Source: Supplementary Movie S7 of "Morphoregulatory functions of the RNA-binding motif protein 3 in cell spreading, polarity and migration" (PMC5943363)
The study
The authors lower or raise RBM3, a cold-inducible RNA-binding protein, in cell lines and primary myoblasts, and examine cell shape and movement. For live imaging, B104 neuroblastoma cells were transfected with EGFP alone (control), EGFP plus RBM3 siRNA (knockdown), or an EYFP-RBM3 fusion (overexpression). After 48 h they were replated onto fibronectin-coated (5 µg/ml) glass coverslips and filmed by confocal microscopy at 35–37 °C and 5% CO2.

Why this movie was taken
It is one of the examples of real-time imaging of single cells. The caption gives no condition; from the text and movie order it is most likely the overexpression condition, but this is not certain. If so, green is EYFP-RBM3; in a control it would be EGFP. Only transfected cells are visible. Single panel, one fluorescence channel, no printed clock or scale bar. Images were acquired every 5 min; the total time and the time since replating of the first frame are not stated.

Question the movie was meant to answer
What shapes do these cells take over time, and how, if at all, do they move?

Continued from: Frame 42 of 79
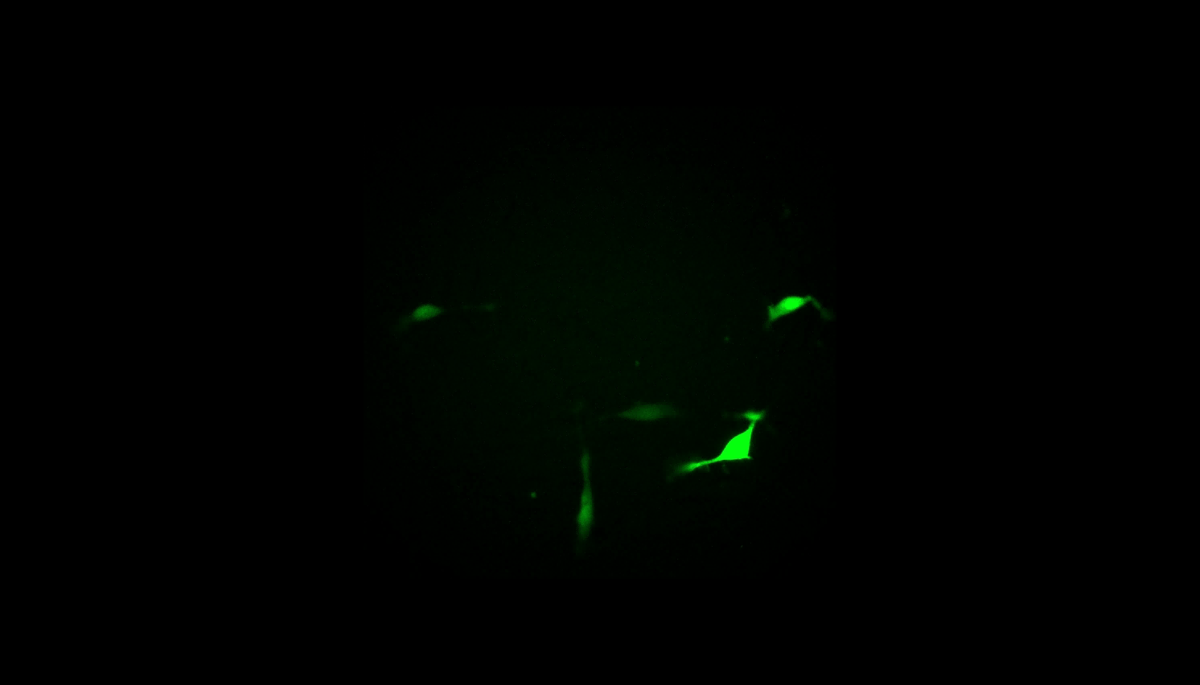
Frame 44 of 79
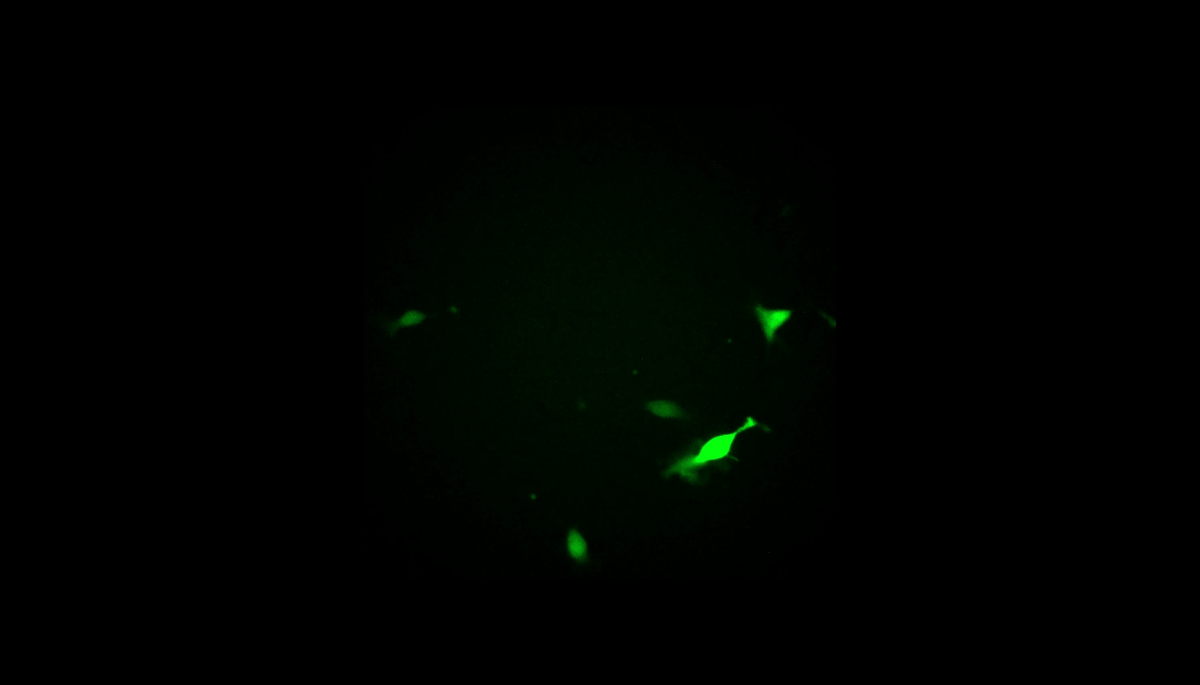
All five cells now advance away from a trailing end, and in three of them that end shortens or is lost, so rear release, the limiting step in earlier stalls, is spreading through the field. The order differs between cells, arguing against one shared trigger. The neighbouring cell goes first: within 5 min it recoils from a spindle into a brighter, compact oval, then keeps moving away from its lost process, this time without obvious blebs. The faint spot near its old tip stays put, strengthening the torn-membrane reading.

The leftmost cell's tail tip holds for 5 min, then retracts toward the body as a small bulb, probably still tethered. The central cell also loses its tail late and shifts toward the brightest cell.

The other two stretch their rears without yet freeing them. The returning cell spreads a two-cornered front; its slack tail thins to a thread, then its outer part lies apart at the field edge, either severed or joined by a link too thin to see. The brightest cell turns its narrow process into a broad, ruffled veil, probably through renewed Rac-driven actin assembly, and its body follows while the opposite stub thins into a tail.

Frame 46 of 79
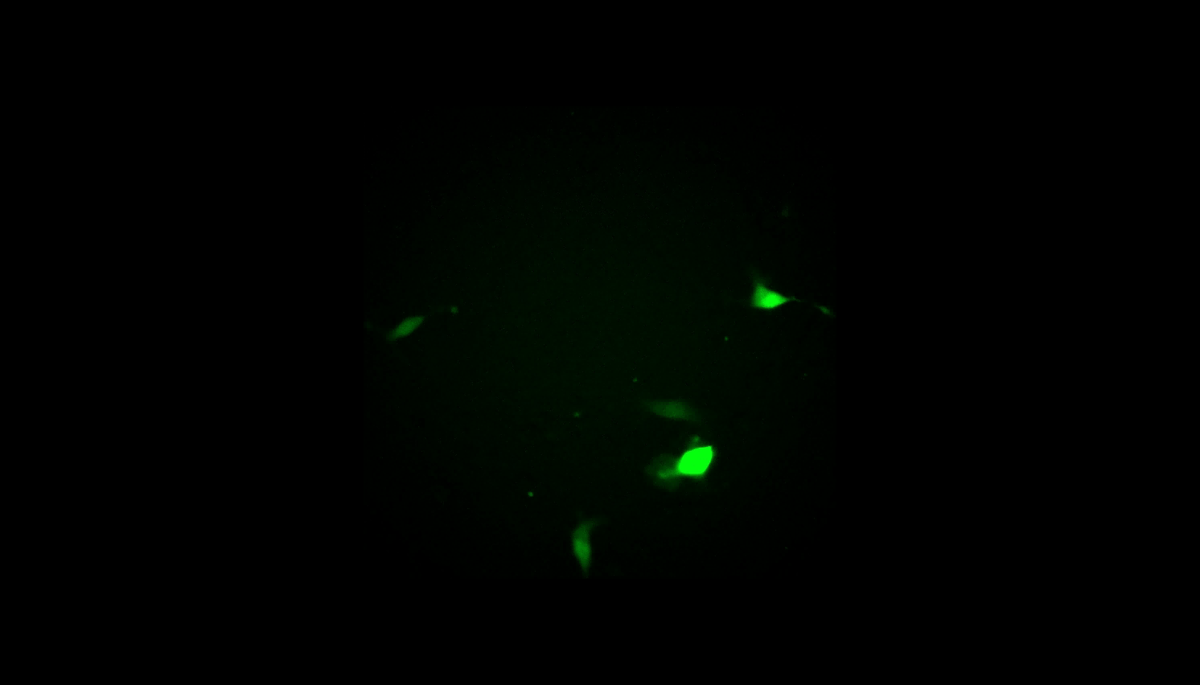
Rear retraction now outlasts the stable front in the brightest cell. It draws its tail down to a short stub within 5 min, then absorbs it within the next 5 min as the body advances most of a body width toward the veil and rounds up. Myosin contraction is probably pulling the body forward, but the veil itself shrinks into a fainter lobe around a short process, and a small bud appears on the flank facing the central cell, so direction may change again.

The returning cell turns: it pushes out a new corner, and within the next 5 min withdraws another and shifts toward the new one. The piece of tail judged probably severed has moved inward behind it, nearly joined by a thread, so it is more likely still tethered. The leftmost cell's bulb stays put on a faint thread as the body narrows, supporting tethering there too.

The neighbouring cell re-spreads from an oval into a curved spindle, and the central cell lengthens and dims, which fits flattening. Both barely move.

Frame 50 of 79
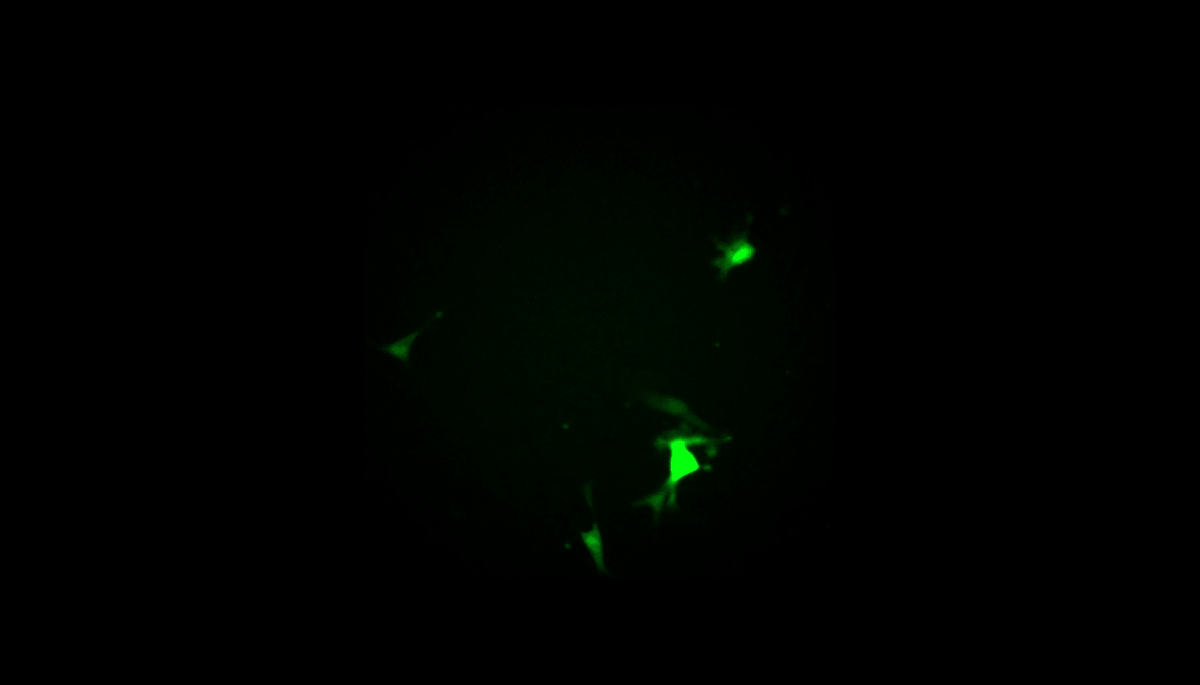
Stored tension is released suddenly in the returning cell, while the brightest cell rebuilds a two-ended axis. The returning cell's tail piece is first joined to the body by a continuous process, so it was tethered rather than severed. Within the next 5 min the tail is gone and the body jumps forward as a bright ball, probably through myosin contraction after rear release. It stays compact for 5 min, then sends out ragged, short protrusions.

The brightest cell expands the flank bud into ruffles, then into a broad crossbar facing the central cell. Its fading veil becomes branched arms below. The inward-curved sides suggest tension between these ends, and the body shifts little. The central cell extends a process alongside the crossbar, though contact is uncertain.

The neighbouring cell forks, then shortens one branch while the other thins to a faint link. The leftmost cell advances and broadens; its bulb finally follows on a visible thread, strengthening the case for tethering.

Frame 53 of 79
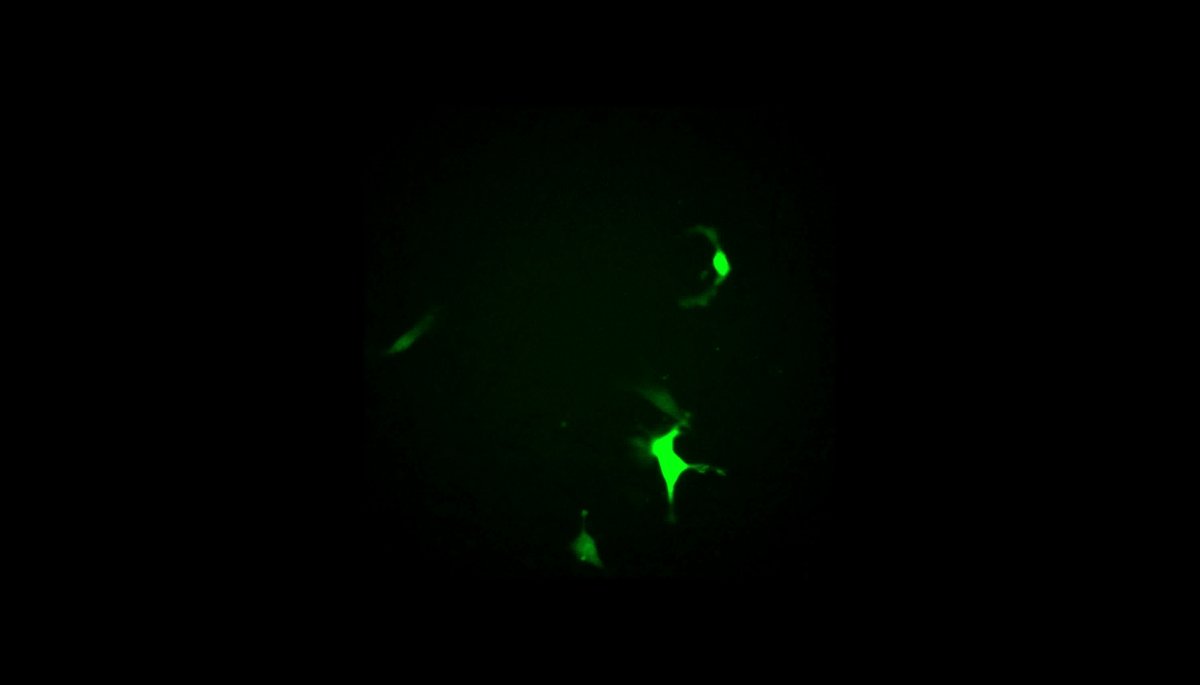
The returning cell swings from spreading to contraction, this time with its ends still attached. For 10 min it flattens and extends opposite corners; within the next 5 min the outer corner is gone and the body becomes a small, bright oval, displaced inward between two curved arms. Myosin tension has probably drained the sheet between separate adhesions, which fits a front splitting in two better than a settled direction.

The brightest cell collapses its branched lower arms into one process within 5 min, which then narrows to a taper. Its thin crossbar arm disappears in the last 5 min while a beaded process from the flank lengthens. The body shifts modestly toward its ruffling side. Its upper corner now meets, or overlaps, the central cell's shortened process.

The leftmost cell's thread thickens as it becomes a spindle, so its trailing process was refilled rather than lost. The neighbouring cell's faint link recoils to a stalked bulb as its body broadens.

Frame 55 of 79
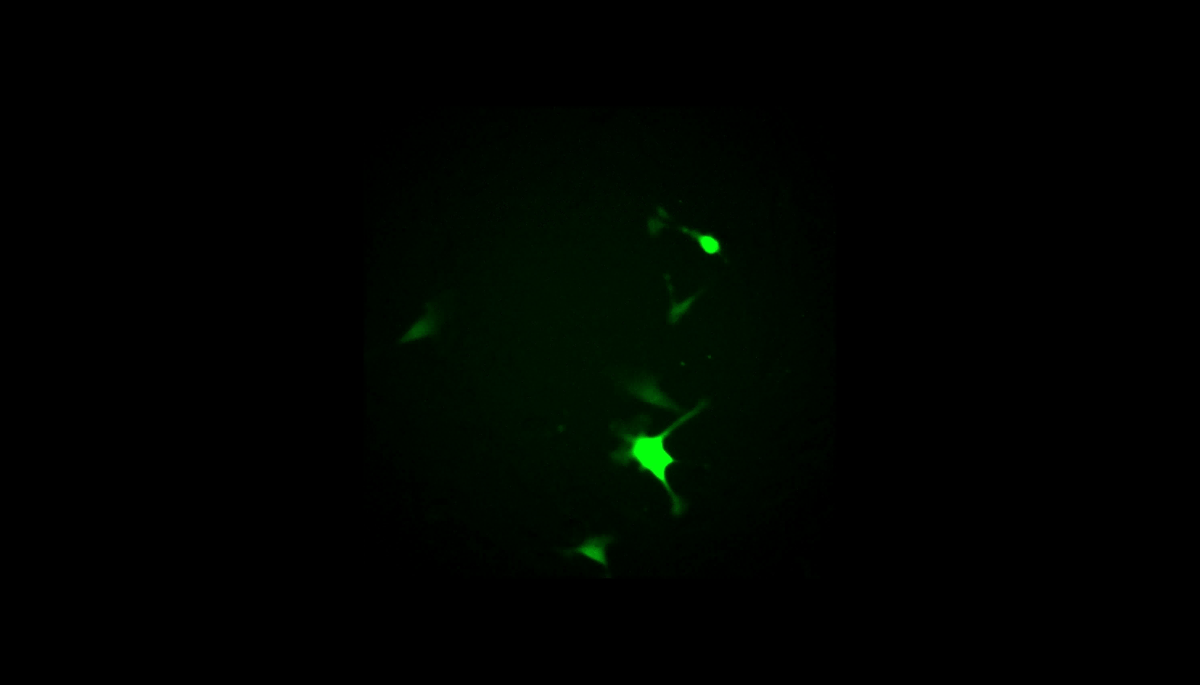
The returning cell breaks its tug-of-war between two fronts. For 5 min both arms stay attached while the lower one is drawn into a thin, straight link, as expected under tension. Within the next 5 min that link disappears and the compact body moves toward the upper, forked tip, probably hauled by myosin once the lower side gave way. The lower front is left as a forked piece, but faint points on it and on the body face each other. Since this cell's earlier "severed" tail proved tethered, detachment is unproven.

The brightest cell moves its body toward enlarging ruffles, probably driven by Rac-dependent actin assembly. Its beaded flank process straightens, then vanishes within 5 min, while its upper corner grows a long process past the central cell. Contact, if real, did not stop this growth.

The leftmost cell reverses its polarity: the trailing process it had refilled now broadens into the front, its former front narrows to a tail, and the body heads back the way it came, nearly a body width in 10 min. The neighbouring cell absorbs its stalked bulb and rounds up within 5 min, then re-spreads with a new process. The central cell fans out away from the brightest cell.

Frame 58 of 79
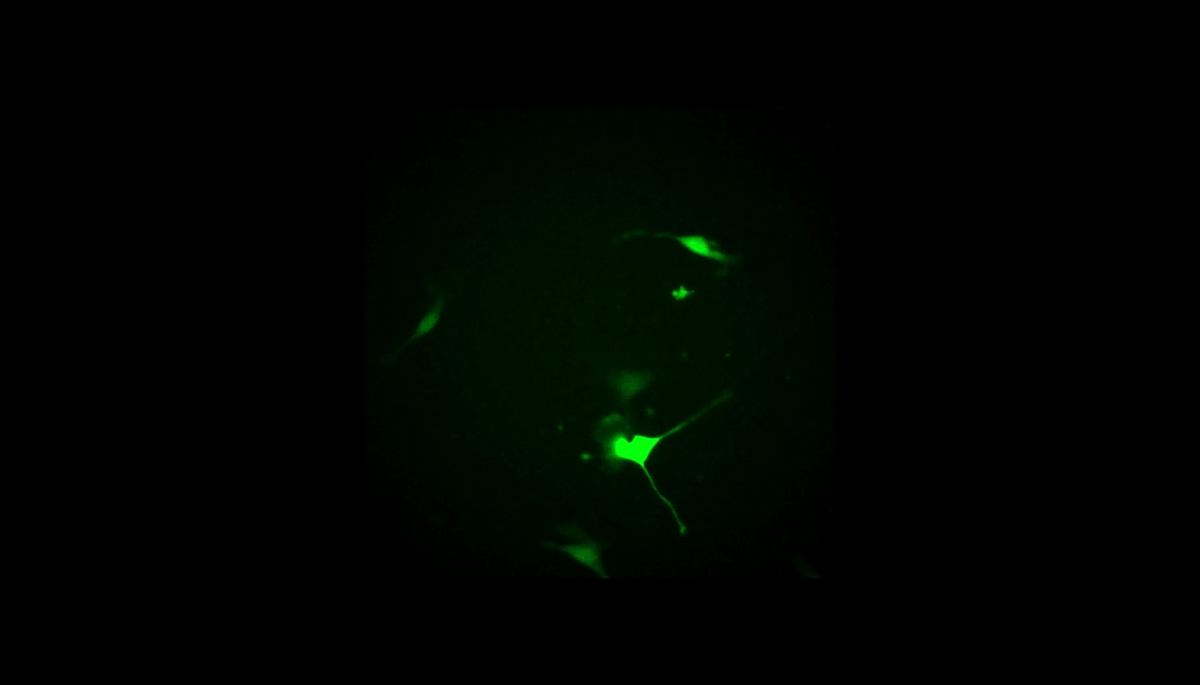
The returning cell appears to have shed part of its cytoplasm. Within 5 min its forked lower piece contracts into a small, bright clump, then puts out a short spike and becomes knobby, while no link to the body is visible. This strengthens the case for detachment, and the piece probably retains working actomyosin, as nucleus-free fragments of other cells do. Meanwhile the compact body becomes lobed, then re-spreads into a spindle with a long, curved process within 10 min, so it recovers from the loss.

The brightest cell advances about half a body width toward its ruffled side, stretching both rear processes; the lower one thins to a thread with a bulbous tip. A short front process appears, then fades within 5 min to an isolated spot that may still be tethered.

The central cell draws in its tail and shifts away from the brightest cell. The leftmost cell's tail grows beyond its former rear as the body edges forward, suggesting active outgrowth. The neighbouring cell changes little.

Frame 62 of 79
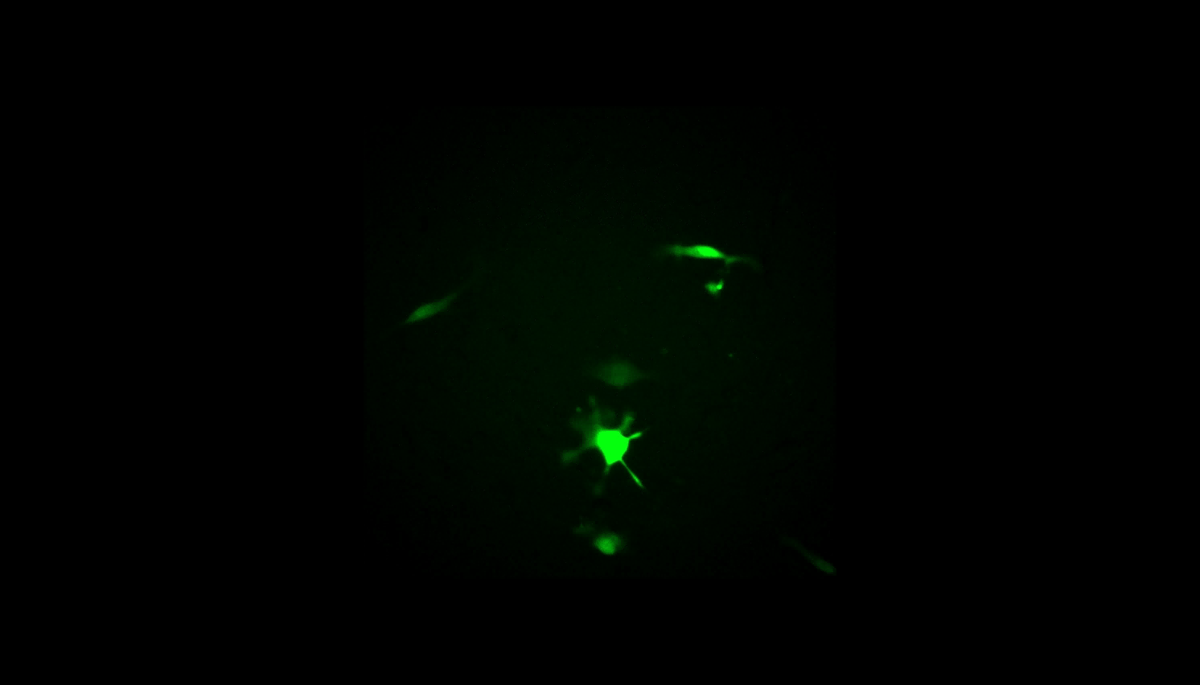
The brightest cell withdraws its rear but does not consolidate one front. Its upper rear process holds for 5 min, then loses about half its length within 5 min and keeps shortening. The lower one shortens slowly, then quickly at the end. The body rounds and edges toward the ruffled side, fitting adhesion release under myosin tension. Meanwhile the veil splits into several arms and stubs appear around the body, suggesting that protrusive activity has spread around the cell instead of staying polarized.

The returning cell draws in its long curved process and sends a new one to its shed piece. The piece barely moves until this process reaches it, then shifts toward the cell while a faint link is visible. The cell is therefore probably pulling it, so an unseen earlier tether is possible and full detachment looks less certain.

The neighbouring cell contracts to a ball for about 10 min, then starts to flatten. The leftmost cell shortens its tail, the central cell becomes lens-shaped, and a dim spindle enters at the field edge.

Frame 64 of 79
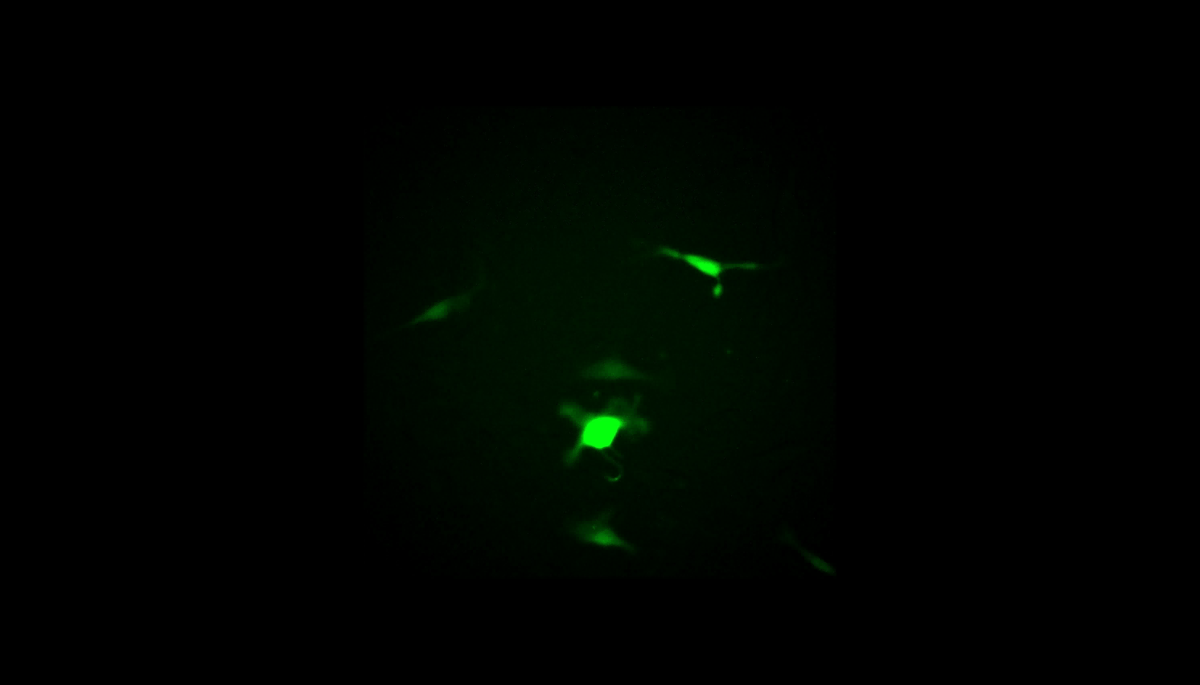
The returning cell now takes back the piece it seemed to have shed. A distinct stalk joins them within 5 min, then shortens as the piece shrinks from a forked clump to a small oval. The piece was drawn toward the cell before, but now it hardly moves while the body tilts and shifts most of a body width down to it. It is probably still adherent, so tension along the stalk now moves the body instead. The piece also loses about a third of its total fluorescence, so its contents are probably draining back through the stalk.

The brightest cell clears its rear: the long process shortens to a stub within 5 min and is gone in the next, and the body moves about half its width toward the ruffled side. A faint process left behind curls into a hook, suggesting it has lost tension. Protrusions regroup into broad lobes, but these point apart, so polarity is only partly restored.

The neighbouring cell re-spreads from a ball into a pointed polygon, again recovering after contraction. The leftmost cell edges toward a broadening end, and the central cell flattens.

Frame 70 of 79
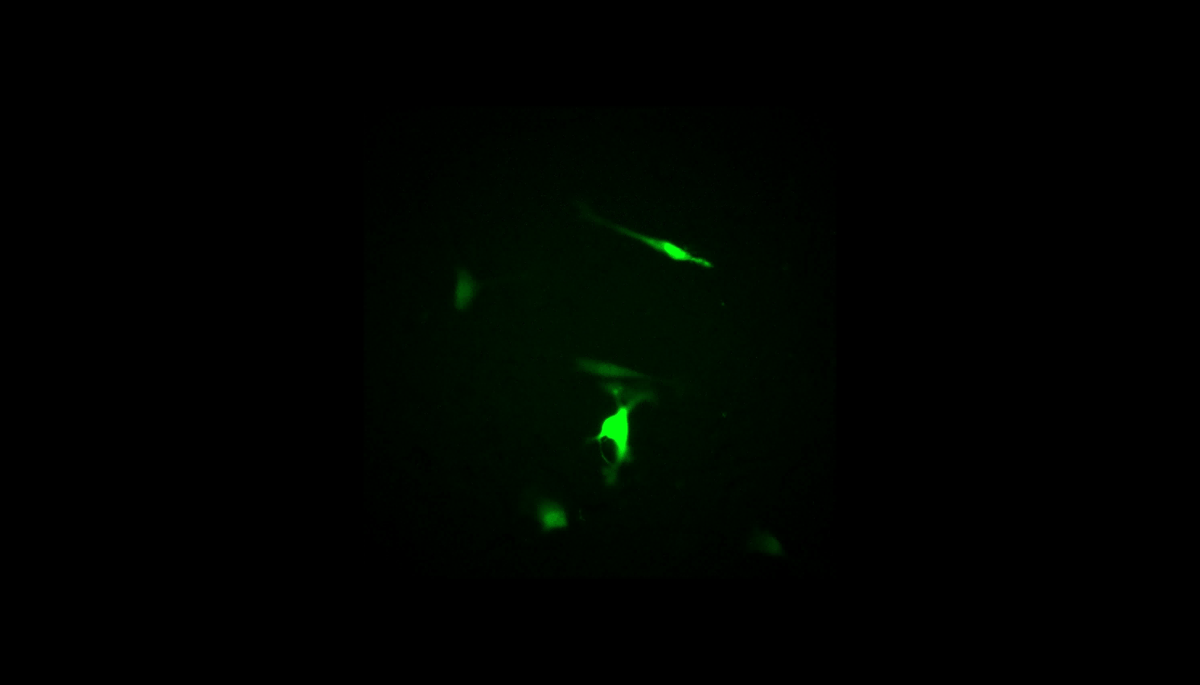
Bodies now catch up with fronts established earlier, again when a rear lets go. The neighbouring cell shows this best: it broadens one end for about 20 min while its body lags, rounds into a bright ball, then within 5 min jumps more than a body width into that faint fan. Myosin probably drove both rounding and advance. The returning cell fully absorbs its piece within 20 min, lengthens the opposite process, and creeps until its rear process shortens abruptly in the last 5 min and its body shifts forward. The leftmost cell likewise loses its tail in one 5 min step and advances.

The brightest cell instead replaces scattered lobes with fans at two opposed ends, so its body narrows but shifts little. Its hooked process straightened within 5 min, so the slack was temporary; it now bows alongside the new lower arm.

The dim newcomer moves steadily behind a broad front, the most persistent migration over this interval. The central cell narrows nearly in place.

